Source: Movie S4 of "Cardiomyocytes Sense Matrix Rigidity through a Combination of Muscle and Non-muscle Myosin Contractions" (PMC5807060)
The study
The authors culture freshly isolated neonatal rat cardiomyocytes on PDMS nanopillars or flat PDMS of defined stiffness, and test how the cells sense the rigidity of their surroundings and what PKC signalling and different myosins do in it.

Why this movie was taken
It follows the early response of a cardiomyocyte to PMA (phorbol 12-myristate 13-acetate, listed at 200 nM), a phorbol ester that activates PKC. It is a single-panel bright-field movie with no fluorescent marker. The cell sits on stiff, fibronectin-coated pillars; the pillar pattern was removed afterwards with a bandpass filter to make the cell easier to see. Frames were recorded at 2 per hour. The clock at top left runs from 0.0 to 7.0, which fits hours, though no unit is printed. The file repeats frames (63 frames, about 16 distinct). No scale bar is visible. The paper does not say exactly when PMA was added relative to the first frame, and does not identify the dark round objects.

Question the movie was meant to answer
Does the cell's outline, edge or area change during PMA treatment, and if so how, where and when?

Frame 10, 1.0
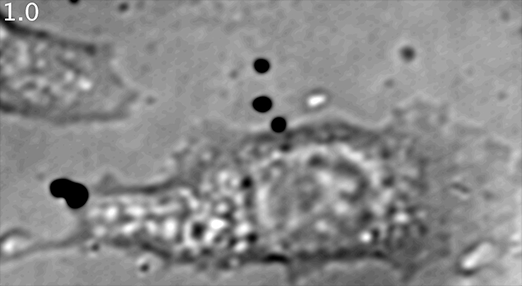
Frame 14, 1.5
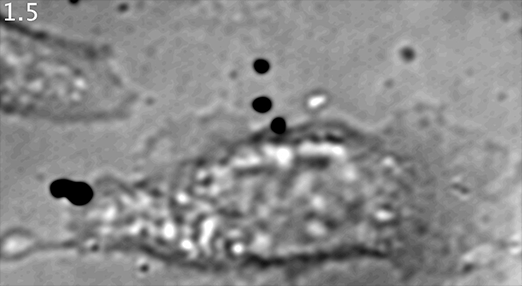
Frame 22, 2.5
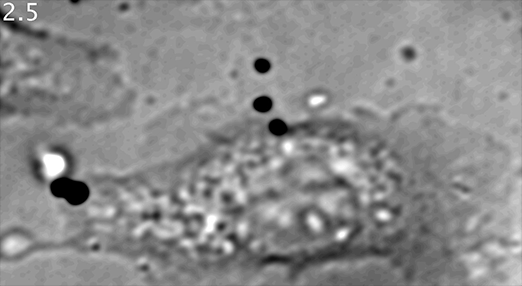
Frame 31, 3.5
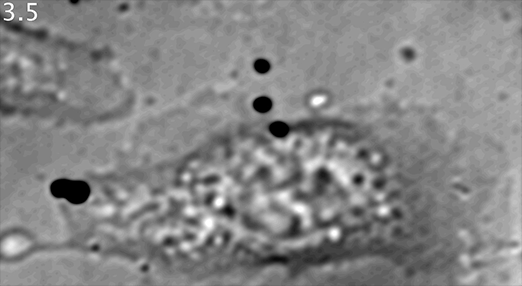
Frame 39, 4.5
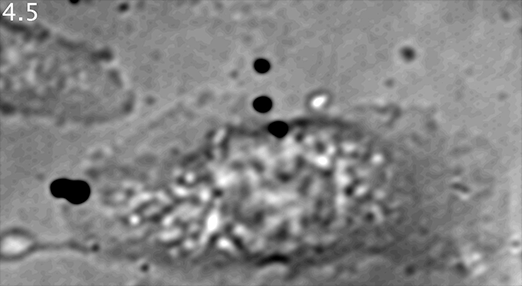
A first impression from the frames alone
The object at the cell border is pulled inward and deformed while its two free neighbours stay put: a possible accidental traction readout. In the frames, the object at the border is round and stationary through about 1.0. Between about 1.0 and 3.0 it shifts toward the cell body by roughly a quarter to a third of its own diameter. It also widens into an oval or lemon shape, then holds position with perhaps a slight return by 7.0. Its outer edge moves as well as its centre, so merging with the dark border does not explain everything. The two objects off the cell do not move, which argues against stage drift. The shift overlaps the fastest spreading. Inference: the cell exerts net inward force or retrograde transport on this object while its edge advances. That complicates the notes' suggestion that tension simply relaxes. If the object is a collapsed or contaminated pillar it reports traction; if it is a loose particle it reports surface transport.

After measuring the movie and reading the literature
Spreading heart cell nudges one dark object inward
In one movie of one drug-treated heart cell, one dark object at the cell's border had its outer edge move about 0.4-0.5 micrometre toward the cell just after the thin cell edge passed it, and mostly stay there, but only one of four objects at the cell moved clearly inward, so this is not a force measurement.

One object in one PMA-treated cardiomyocyte is displaced toward the cell body; what moved it is untested. There is no untreated cell, inhibitor, raw image or z-stack for this event.

The movement itself is seen. Against two dark neighbours, the object's outer edge is steady to 1.5 h, moves inward about 4 px by 3.0-3.5 h and then largely stays, returning about 1.3 px by 7 h. That is 28% of its diameter, or 0.4-0.5 um; the figure bar and the stated pillar pitch disagree on scale. A faint pillar lattice left by the filter confirms that drift is small. Placing the unmoved object in later surroundings shifts its edge at most 0.15 px, and a synthetic filter at most 0.3 px. The oval shape is weaker evidence: much of it is merging with the dark border, though the free arc also flattens.

The timing is suggestive. The lamella fringe beside the object passes it between 1.5 and 2.0 h, and most of the shift follows at 2.0-3.0 h. The thick border next to it moves outward meanwhile.

Other measurements go against an orderly inward pull. Of four objects at the cell, one moves clearly inward. The middle object is flanked by lamella from about 2.5-3.5 h and does not move beyond 0.4 px. The clump's right lobe goes upward with noisy steps, and the bright particle slides sideways and rotates. Lattice windows beside the object average 0.12 and 0.22 px inward, above off-cell placebos, but a third is unusable, a near-mask off-cell window shows a similar bias, and single bent pillars would be missed. The lattice neither confirms nor excludes traction.

I favour a loosely held particle or defect dragged or tilted by the cell (60%, inferred). An optical effect of the passing margin stays possible (20%). A bent pillar is less likely (15%): the shift is about ten times the mean stiff-pillar value and outlasts most events in the paper. Free actin-flow transport would be hundreds of times faster.

The paper shows the object in Fig 3A without comment. It already reports slow edge pulling and raised diastolic displacement after PMA, and S5-S7 add no live record of this event. Particles pulled at cell edges are known. What remains is one uncalibrated event of a known kind. Fibronectin beads with and without PMA and blebbistatin, with z-stacks, would test it.

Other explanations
(a) Optical effect (refraction, oblique light or local focus as the thick margin passes) or change in a composite object: about 20%. For: black is saturated, the thick margin advances beside it, and the timing fits equally. Against: background and edge slope are little changed and neighbours are stable. Not testable without raw z-data.

(b) Bent pillar or collapsed pillar cluster reporting traction: about 15%. For: inward, partial return. Against: 400-500 nm is about ten times the 47 nm mean diastolic displacement at 6 pN/nm; Fig S2 shows example peaks up to about 130 nm, 90th-percentile values below about 100 nm on the two stiffer arrays, and mostly 1-3 h events, whereas this lasts at least 4 h.
Lattice test, inconclusive: two windows beside the object moved inward 0.12 and 0.22 px on average, above 24 off-cell placebo windows (max 0.08 px); a third was unusable (sd 1.35 px). The placebos are not matched for masks or lamella: an off-cell window near masked objects, y=85, also gave 0.05-0.31 px, and single-frame values near the object scatter from about -0.45 to +0.56 px. Injection shows an 8-px patch is recovered at only 15-20%, so a single bent pillar would be missed.

(c) Dark-border merging or filter alone: about 5%; explains part of the widening, not the retreating edge.

(d) Drift: excluded as the cause of 4 px.

(e) Free retrograde transport: disfavoured. About 0.1 nm/s averaged over 1-1.5 h against about 46 nm/s for beads. Faster motion within a 0.5 h gap cannot be seen, but three successive steps and a stop argue against it.

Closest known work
Nearest: PMC5807060 (source, opened). Same: slow inward pulling at the cardiomyocyte edge, larger diastolic displacement with PMA. Differs: tracked intact pillars, tens to about 100 nm on stiffer arrays, many cells.

PMC5299216 (opened, passages): beads bound to fibroblast lamellipodia move rearward at about 46 nm/s, mainly by actin polymerization. Same: particle moves inward at an advancing edge. Differs: cell type, coated trapped beads, hundreds of times faster.

PMC3556026 (opened, passages): leading-edge fibronectin beads displaced by traction. Differs: calibrated traps, minutes.

PMC1301673 (centripetal movement of engulfed particles, cited in PMC3556026): tried, not available, so not checked.

Left as new: one uncalibrated event, an unidentified object shifting 0.4-0.5 um just after lamella passage in a PMA-treated cardiomyocyte.

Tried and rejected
Drift (rejected as cause). Filter or border artefact (rejected for the outer edge; accepted for part of the widening). Local lattice traction: inconclusive, as unmatched placebos and near-mask bias prevent a claim. My first report gave 0.1-0.3 px lattice motion near the object without its scatter, and called the middle object untouched by the cell's spread; both are corrected here. A consistent inward traction field: not supported, 1 of 4 objects. First tracking run used wrong seeds and gave no data; rerun in a check. Defects in mmc3 and mmc4 too noisy. Eight literature searches found no report of PMA-induced particle displacement by cardiomyocytes.

